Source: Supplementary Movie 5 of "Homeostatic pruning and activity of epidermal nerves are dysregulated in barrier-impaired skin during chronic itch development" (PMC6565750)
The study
The authors image sensory nerve fibres in the ear skin of living, anaesthetised mice, together with the tight junctions between keratinocytes of the granular layer, a barrier near the skin surface. They compare normal skin with mouse models of barrier impairment and chronic itch.

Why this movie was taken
It is the control (normal skin) recording, from an adult Nav1.8-tdTomato ZO-1-Venus mouse. Red/orange is tdTomato in Nav1.8-lineage sensory nerve fibres; green is Venus fused to the tight junction protein ZO-1, which labels epidermal tight junctions, seen as polygonal outlines of keratinocytes. Single panel, intravital confocal, shown as a 3D-rendered stack in a white frame, projection depth 18 µm, field about 145 µm wide. The printed clock (h:mm:ss) runs from 0:00:00 to 3:12:00, about 6 min per frame. Scale bar 20 µm.

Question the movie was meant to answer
How do the nerve fibres and the tight junctions in normal epidermis behave over a few hours, and is there any relation between the two in space or time?

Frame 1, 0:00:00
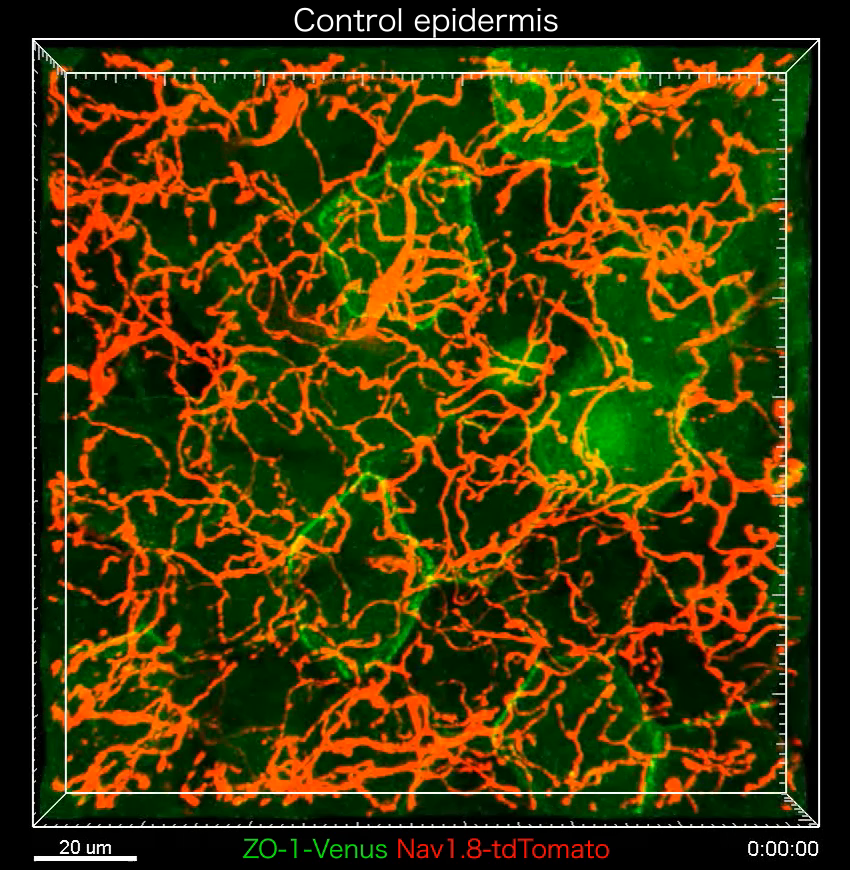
Nav1.8-lineage sensory fibres, many of them nociceptive, rise from the dermis and branch among living keratinocytes. Above or around their endings, granular-layer keratinocytes seal to one another with tight junctions, where ZO-1 is the scaffold linking the membrane seal to actin. In mouse skin generally, this seal sits in the second granular layer and is rebuilt as cells move outward and are shed, with a new junction forming beneath the old one. Nerve endings therefore face a boundary that keeps being renewed, and the recording asks whether they grow, retract or break in relation to it.

At the start, this normal epidermis is densely innervated: thicker bundles, probably close to where fibres enter, feed thin, winding, often beaded branches, many with free or slightly swollen tips. ZO-1 traces only some keratinocyte borders clearly, including a nearly complete polygon roughly 30 by 40 µm, consistent with a broad, flattened granular cell. Other cells show diffuse Venus, perhaps from differing reporter levels or junction maturity. Several fibres run along or across these borders, but because 18 µm of depth is superimposed, overlap does not show contact or penetration. One time point cannot separate growing tips from retracting ones.

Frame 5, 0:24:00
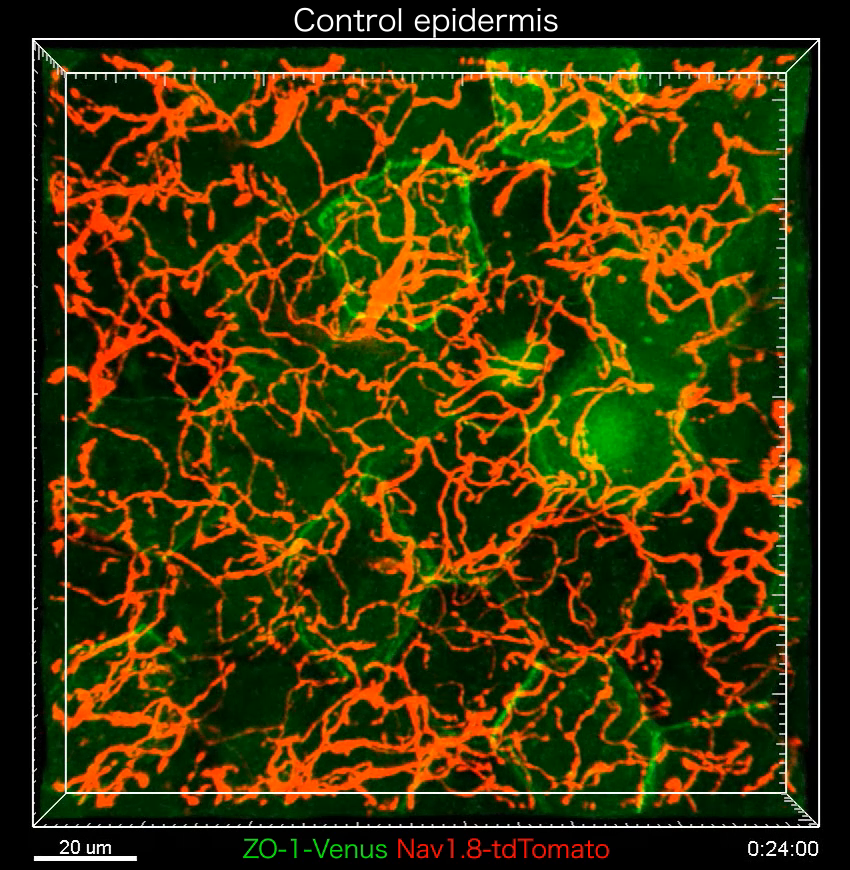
The epidermis keeps its main innervation in place while fine endings remodel and junction signal changes cell by cell. Over 24 minutes, the thicker nerve bundles and most branch points hold position, whereas some thin terminals shift or change length. Over the granular cell with the bright three-way junction, one fine branch appears to lengthen and close a gap to its neighbour. Such local change probably reflects cytoskeletal extension and withdrawal at tips, although movement in depth could mimic either.

The clearest junctional change is in the nearly complete ZO-1 polygon noted earlier: its borders fade steadily and lose roughly a third to a half of their signal by 0:24, while the three-way junction and another strongly outlined cell, over a thick nerve bundle, hold theirs. Bleaching or general focus drift should dim them together, so this keratinocyte is probably losing ZO-1 from an ageing junction or shifting in depth. No replacement outline is evident beneath it yet. Fibres beside it remain continuous, so nothing links its fading to nerve retraction or breakage.

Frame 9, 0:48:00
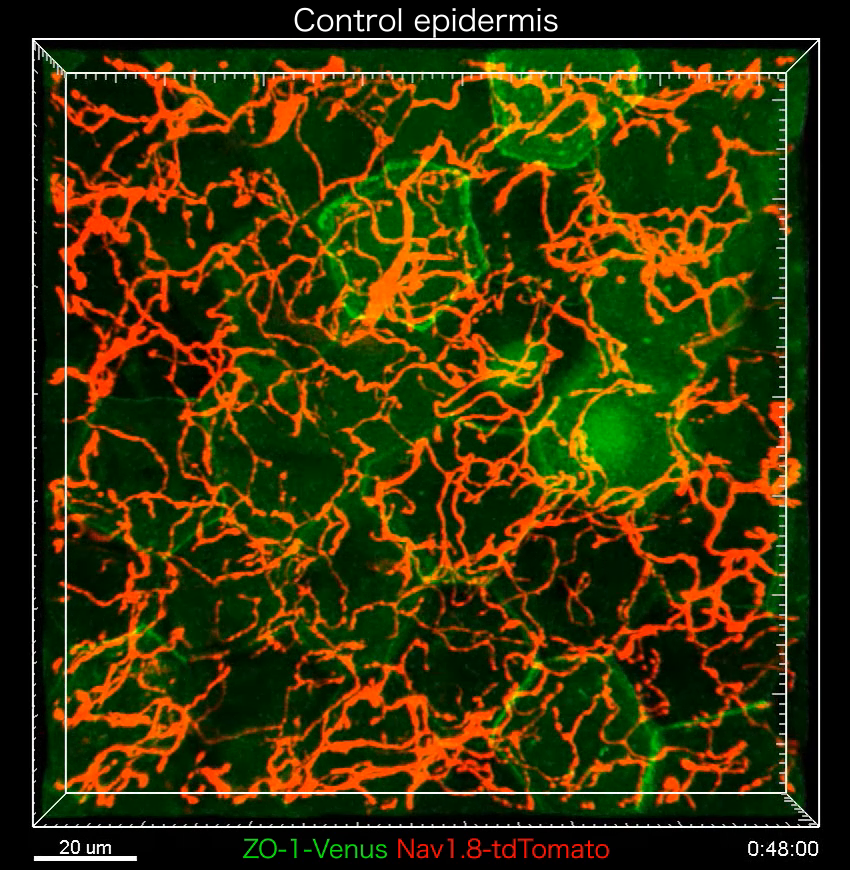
The epidermis continues to clear an old junction cell by cell while the nerve plexus around it rearranges only at its fine ends. The keratinocyte already losing ZO-1 keeps only about a quarter to a third of its original border signal by 0:48, while other outlined cells keep theirs. This selective, progressive loss favours junction disassembly, probably as the cell moves toward cornification, although displacement in depth remains possible. What remains on two of its sides is a thin line lying just inside the old, broad edge, which is where a replacement seal would be expected. Between this cell and the three-way-junction cell sits another, weakly labelled keratinocyte; its far border, facing a dim neighbour, is also slightly easier to see, but still too weak to interpret.

A swollen nerve profile inside the fading cell's side border dims to background by about 0:42, while surrounding branches persist; it may have withdrawn or left the imaged depth. An isolated short fibre over the dim cell thins too, and a small branch near the three-way junction reshapes into an arch. Terminal remodelling therefore also occurs where junctions are stable, so the fading border and lost nerve profile are only a coincidence in place and time.

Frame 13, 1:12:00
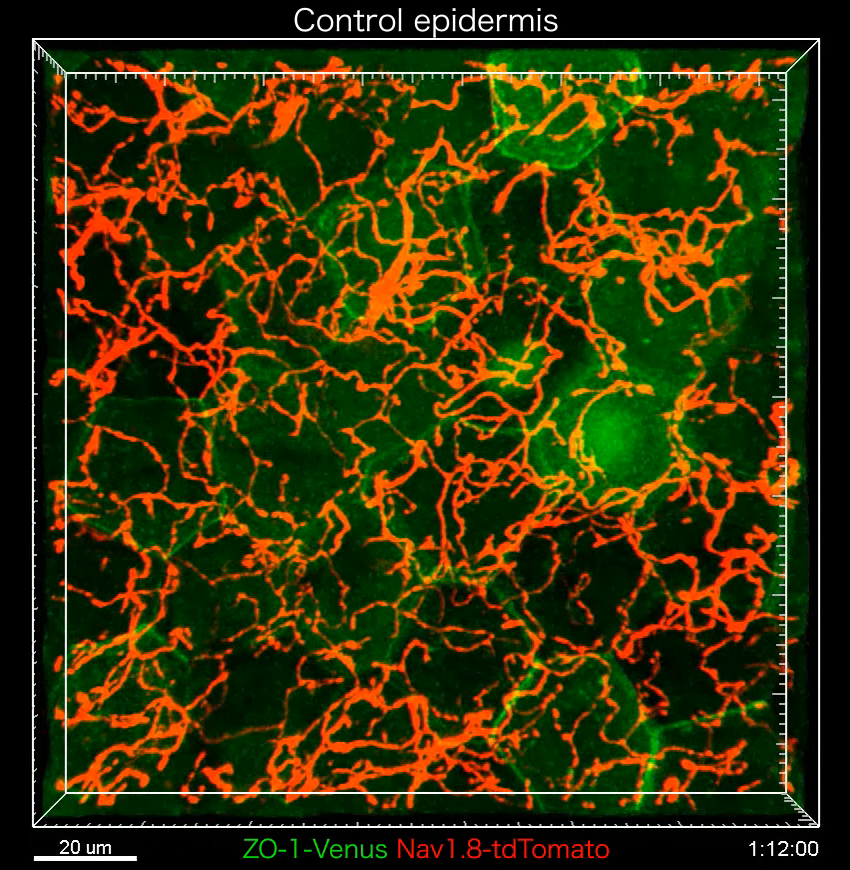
A second granular keratinocyte now dismantles its seal. The cell over the thick nerve bundle, sharply outlined until 0:48, begins losing ZO-1 within about 6 to 12 minutes and keeps roughly a third to two-thirds of its border signal by 1:12, while the three-way junction persists. This selective, staggered loss again fits an ageing junction coming apart, probably as the cell cornifies. Along one side a faint thin line starts to show about 4 µm inside the fading edge. In mouse ear skin a smaller polygon forms beneath the old one before the old one disappears (PMC5127639), so this is probably the replacement seal. The weakly labelled keratinocyte between the first cell to fade and the three-way-junction cell also gains a crisper border toward its dim neighbour, although a small depth shift could sharpen it.

The bundle under the newly fading cell stays continuous, so junction loss there does not disrupt it. By contrast, the fine branched terminal in the middle of the three-way-junction cell thins and breaks into beaded pieces, losing about a third of its area. This suggests terminal pruning without local junction loss.

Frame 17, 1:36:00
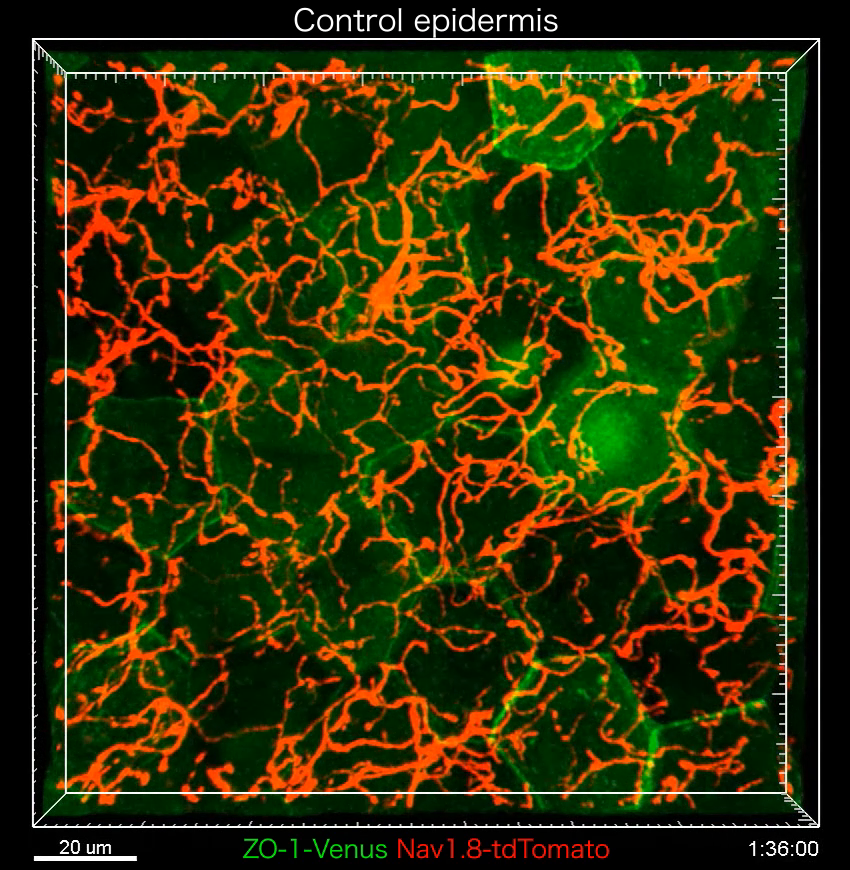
The epidermis starts no new seal loss in this stretch, but finishes an earlier one and goes on building others. The cell over the thick nerve bundle falls to faint ZO-1 traces, and the thin line inside its old edge stands out more clearly, which fits a replacement seal. Thin borders around the keratinocyte between the first cell to fade and the three-way-junction cell persist, which makes flicker an unlikely explanation, although depth alone could still account for them. The three-way junction stays bright.

The nerves again change at fine ends, and mostly by loss. In the middle of the three-way-junction cell, the beaded terminal fades to little more than a third of its starting area, so it is being removed rather than merely thinned. A winding terminal nearby thins at its upper end to an isolated bead, and endings hanging over the nucleus of the cell with strong diffuse Venus shorten into fragments. A short, delicate branch becomes visible over the dim cell from about 1:30, the one sign of probable growth. None of these losses coincides with a collapsing seal beside it. The thick bundle still runs intact beneath the faded cell.

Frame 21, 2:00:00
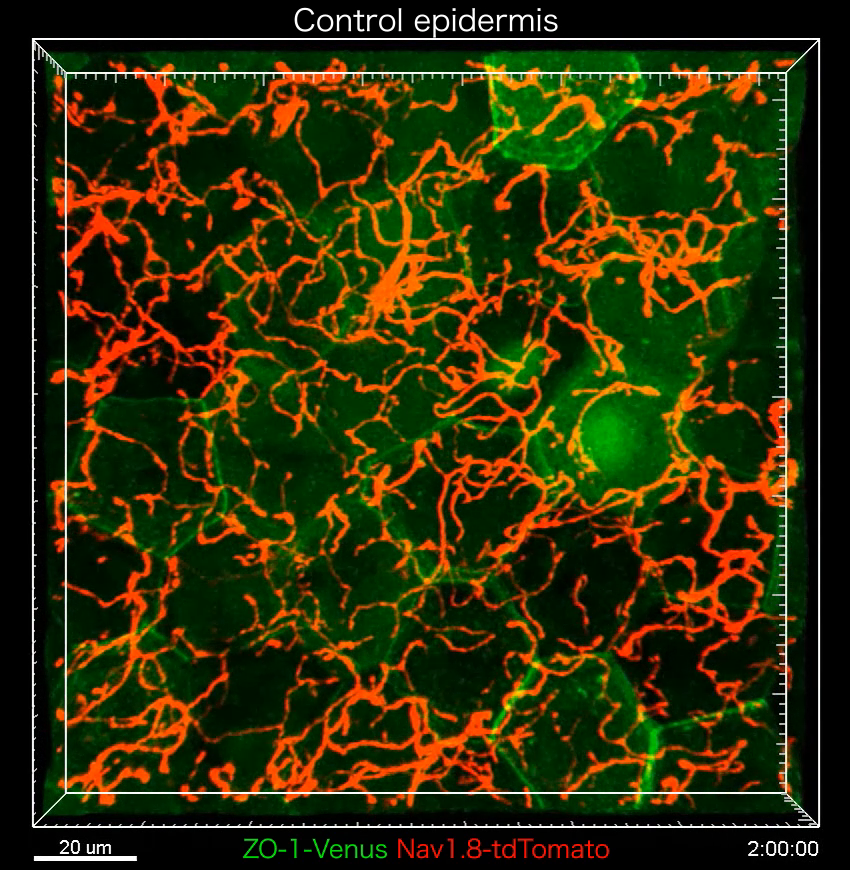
The epidermis completes the removal of one terminal while several seals strengthen. A keratinocyte on the far side of the plexus from the three-way-junction cell, whose thin ZO-1 outline has been strengthening slowly since the start, gains most on its outer and plexus-facing sides. The three-way junction itself brightens, and the lower border of the keratinocyte between the first cell to fade and the three-way-junction cell begins to thicken. A thin curved border in the central epidermis is also easier to follow. Gradual ZO-1 recruitment into maturing junctions would explain this. A depth shift could sharpen several borders together, but bleaching could not. No strong outline begins to collapse.

Inside the brightening outline of the three-way-junction cell, the beaded central terminal dwindles to a few dots and a faint strand, about a quarter of its starting area. Over the far-side cell, a fibre crossing the interior thins and loses its link to the fibres at the border. Nerve loss therefore accompanies strengthening seals in two cells, though it does not show which acts on which. Along the three-way-junction cell's left border a winding terminal still appears to extend, and the isolated short fibre over the dim cell straightens and thins.

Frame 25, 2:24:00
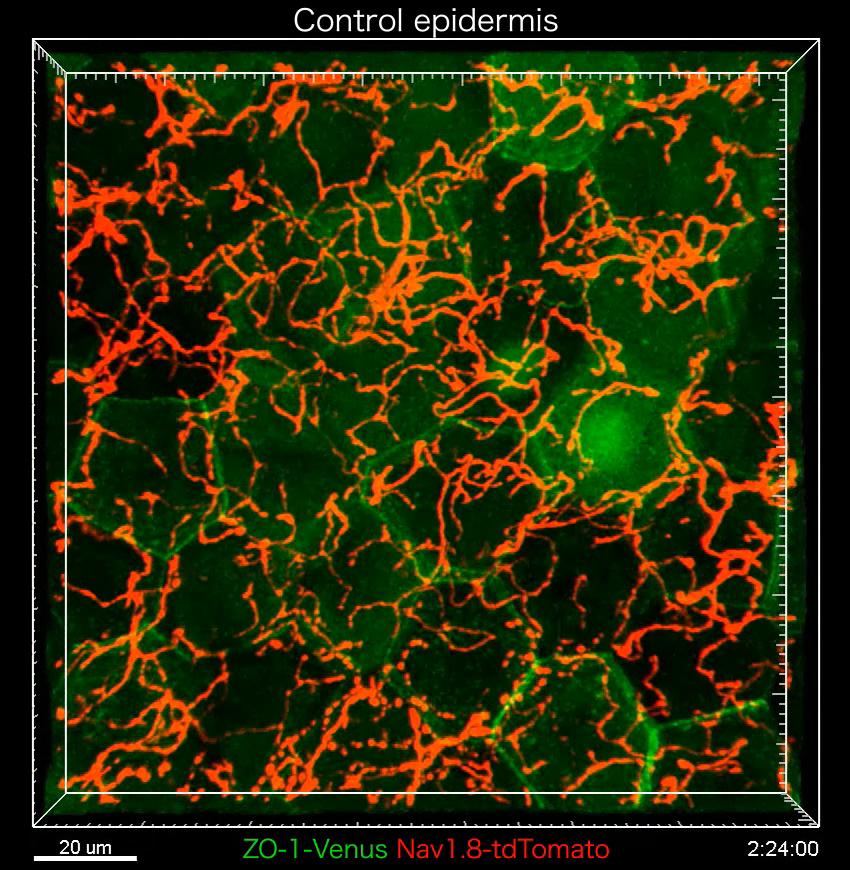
A local group of nerve fibres changes shape abruptly, a contrast with the earlier trimming of single tips. One fine fibre starts to bead by 2:18, and between 2:18 and 2:24 many Nav1.8-lineage branches in one area turn from smooth to beaded together. They lie around the keratinocyte between the first cell to fade and the three-way-junction cell, and in the plexus beyond its lower border; fibres elsewhere show no comparable change. Cytoplasm probably gathers into swellings joined by thin necks too dim to see, so apparent gaps need not be breaks. In cultured sensory axons, a late calcium influx precedes swelling and fragmentation (PMC8612704); mechanical, metabolic or light stress could also contribute here, but the confinement to one area argues against a field-wide insult.

The lower border of that intervening cell has been thickening before the beading, so fibres bead around a seal that is forming, not one being lost. The three-way junction stays bright. The thick bundle under the second faded cell narrows, from roughly 3.6 to 2.8 µm. Separately, the brightly labelled keratinocyte at the field's edge loses about a third of its border Venus but only about a tenth of its body signal, mainly after 2:06. It is probably another ageing cell, though a depth shift is possible.

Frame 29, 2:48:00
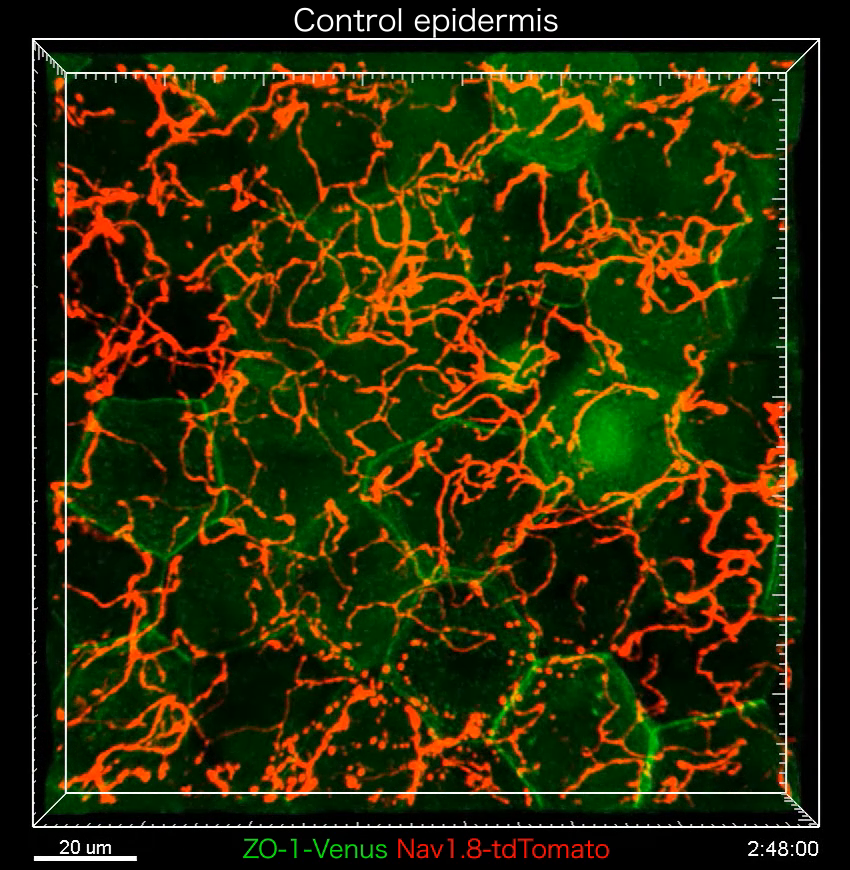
The nerve beading settles into a local, persistent state. Around the keratinocyte between the first cell to fade and the three-way-junction cell, and in the plexus beyond its lower border, swellings become rounder and more separate, and nearly all of those present at 2:30 are still in place at 2:48. This makes brief, fully reversible swelling less likely and fits fragmentation of terminal axons, although necks too thin to see could still join the beads. Fibres over the far half of the three-way-junction cell and most elsewhere look smooth and continuous, so the damage is confined to connected neighbours.

The beads line the intervening cell's borders, spread along the lower edge of the first cell to fade and fill the adjoining plexus. Meanwhile the intervening cell's outline keeps strengthening along its lower left side, as a band rather than a single line. One possibility is that a newly forming seal cuts off endings that cross it and these then fragment, but without depth this remains a guess, since a few thin fibres cross the same cell's interior and upper border intact. The brightly labelled cell at the field's edge holds its reduced Venus with little further loss and no obvious nerve breakage nearby.

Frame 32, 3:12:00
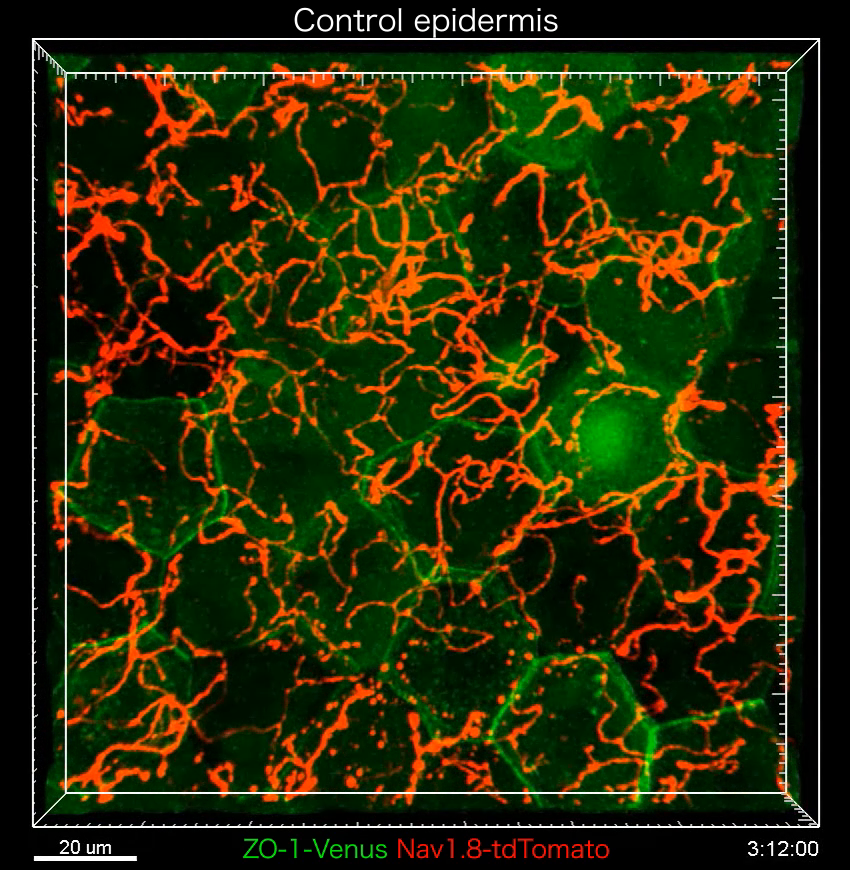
The epidermis begins to clear the fragmented endings while a second site starts to break up. In the plexus beside and below the keratinocyte between the first cell to fade and the three-way-junction cell, nerve signal falls by about a fifth. About a quarter of the beads present at 2:30 are gone by 3:12, most of them lost after 2:48, and the survivors stay rounded and separate without rejoining; further stretches break into new beads. This strengthens the case for pruning of terminals over reversible swelling. Keratinocytes engulf such debris in larval zebrafish and flies, but in adult zebrafish skin Langerhans cells do most of it (PMC10110399), so the clearing cell here is unknown, and beads could also fade or leave the imaged depth.

Over the keratinocyte with strong diffuse Venus, a curved branch that was smooth at 2:48 has split into beads by 3:12, mainly after 3:00, without an obvious change in that cell's signal. Fragmentation is therefore not confined to the area around the intervening cell.

The three-way-junction cell's seal brightens, the intervening cell's lower border goes on thickening, and a border of a cell across the plexus sharpens. Most larger fibres outside the beaded area remain continuous, so this normal skin combines local terminal loss with preserved innervation and staggered junction renewal; overlap in projection cannot establish that one drives the other.

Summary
Sensory endings branch among living keratinocytes, while granular cells above or around them maintain ZO-1-scaffolded seals that must be renewed as cells move outward. One outlined cell lost ZO-1 steadily, by a third to a half at 0:24 and to about a quarter to a third of its starting signal at 0:48. The cell over the thick nerve bundle held its outline to 0:48, then faded by 1:36, and a strongly labelled edge cell partly faded after 2:06. Thinner borders appeared or sharpened throughout: inside the two early-fading polygons, around a far-side polygon, and around the keratinocyte between the first-fading cell and the three-way-junction cell.

Fine terminals were lost stepwise. The central terminal over the three-way-junction cell beaded from 1:12 and was nearly gone by 2:12. Between 2:18 and 2:24, many fibres around the intervening keratinocyte and in the plexus beyond it beaded together; by 3:12 about a quarter of those beads had gone. A branch over the strongly diffuse-Venus cell also beaded by 3:12. Both labels dim slowly over the whole field, so gradual thinning alone is not evidence of pruning.

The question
The movie answers partly. It clearly shows staggered junction loss (0:00 to 1:36), gradual border strengthening (0:00 to 3:12) and local nerve fragmentation (1:12 to 2:12, then 2:24 to 3:12). The association is with seals being built, not with seals being lost. A companion close-up of the same region, with ZO-1 shown alone, has the intervening cell's lower border rising from about 1:12 to 1:24, roughly an hour before the fibres crossing it fragment. The three-way-junction cell's outline brightened about 1.5-fold while its central terminal disappeared, and nerve area within the sharpening far-side polygon fell to about 35% of its start, against 55 to 70% in most other areas. This fits pruning where endings meet a newly forming seal. By contrast, the thick bundle stayed continuous while the junction over it dissolved. Against a simple rule, beads also lie well away from the new border, the dim cell lost fibres with no strong outline of its own, and the diffuse-Venus cell's branch beaded without an obvious junction change. Projection hides whether endings lie above, below or through a seal, so causation remains untested.

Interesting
First, many neighbouring branches bead within about 6 minutes and then fragment. In cultured sensory axons a late calcium influx comes just before swelling and fragmentation (PMC8612704), so calcium-driven terminal degeneration is likely; imaging stress is less so, because the change is local. I am confident of the beading, less so of its cause. Calcium imaging and lower light exposure would help. SARM1-deficient mice would test later degeneration better than beading, because cultured axons lacking SARM1 still form spheroids (PMC7508847).

Second, thin new borders lie about 4 µm inside one side of the second early-fading polygon and 2 to 3 µm inside one side of the first. This matches the smaller interior polygon known to form beneath an old one in mouse ear skin (PMC5127639), with moderate confidence. Depth-resolved tracking of ZO-1 with a membrane marker could show whether each forms beneath its predecessor.

Third, the thick bundle under the second fading cell still looks intact at 1:36, yet it slims markedly between 2:00 and 3:12, to about half its original width, and resolves into fine branches while fibres elsewhere narrow much less. The slimming is clear, but it may have remodelled or, equally plausibly, left the imaged depth. Deeper stacks registered to a stable dermal landmark would decide.

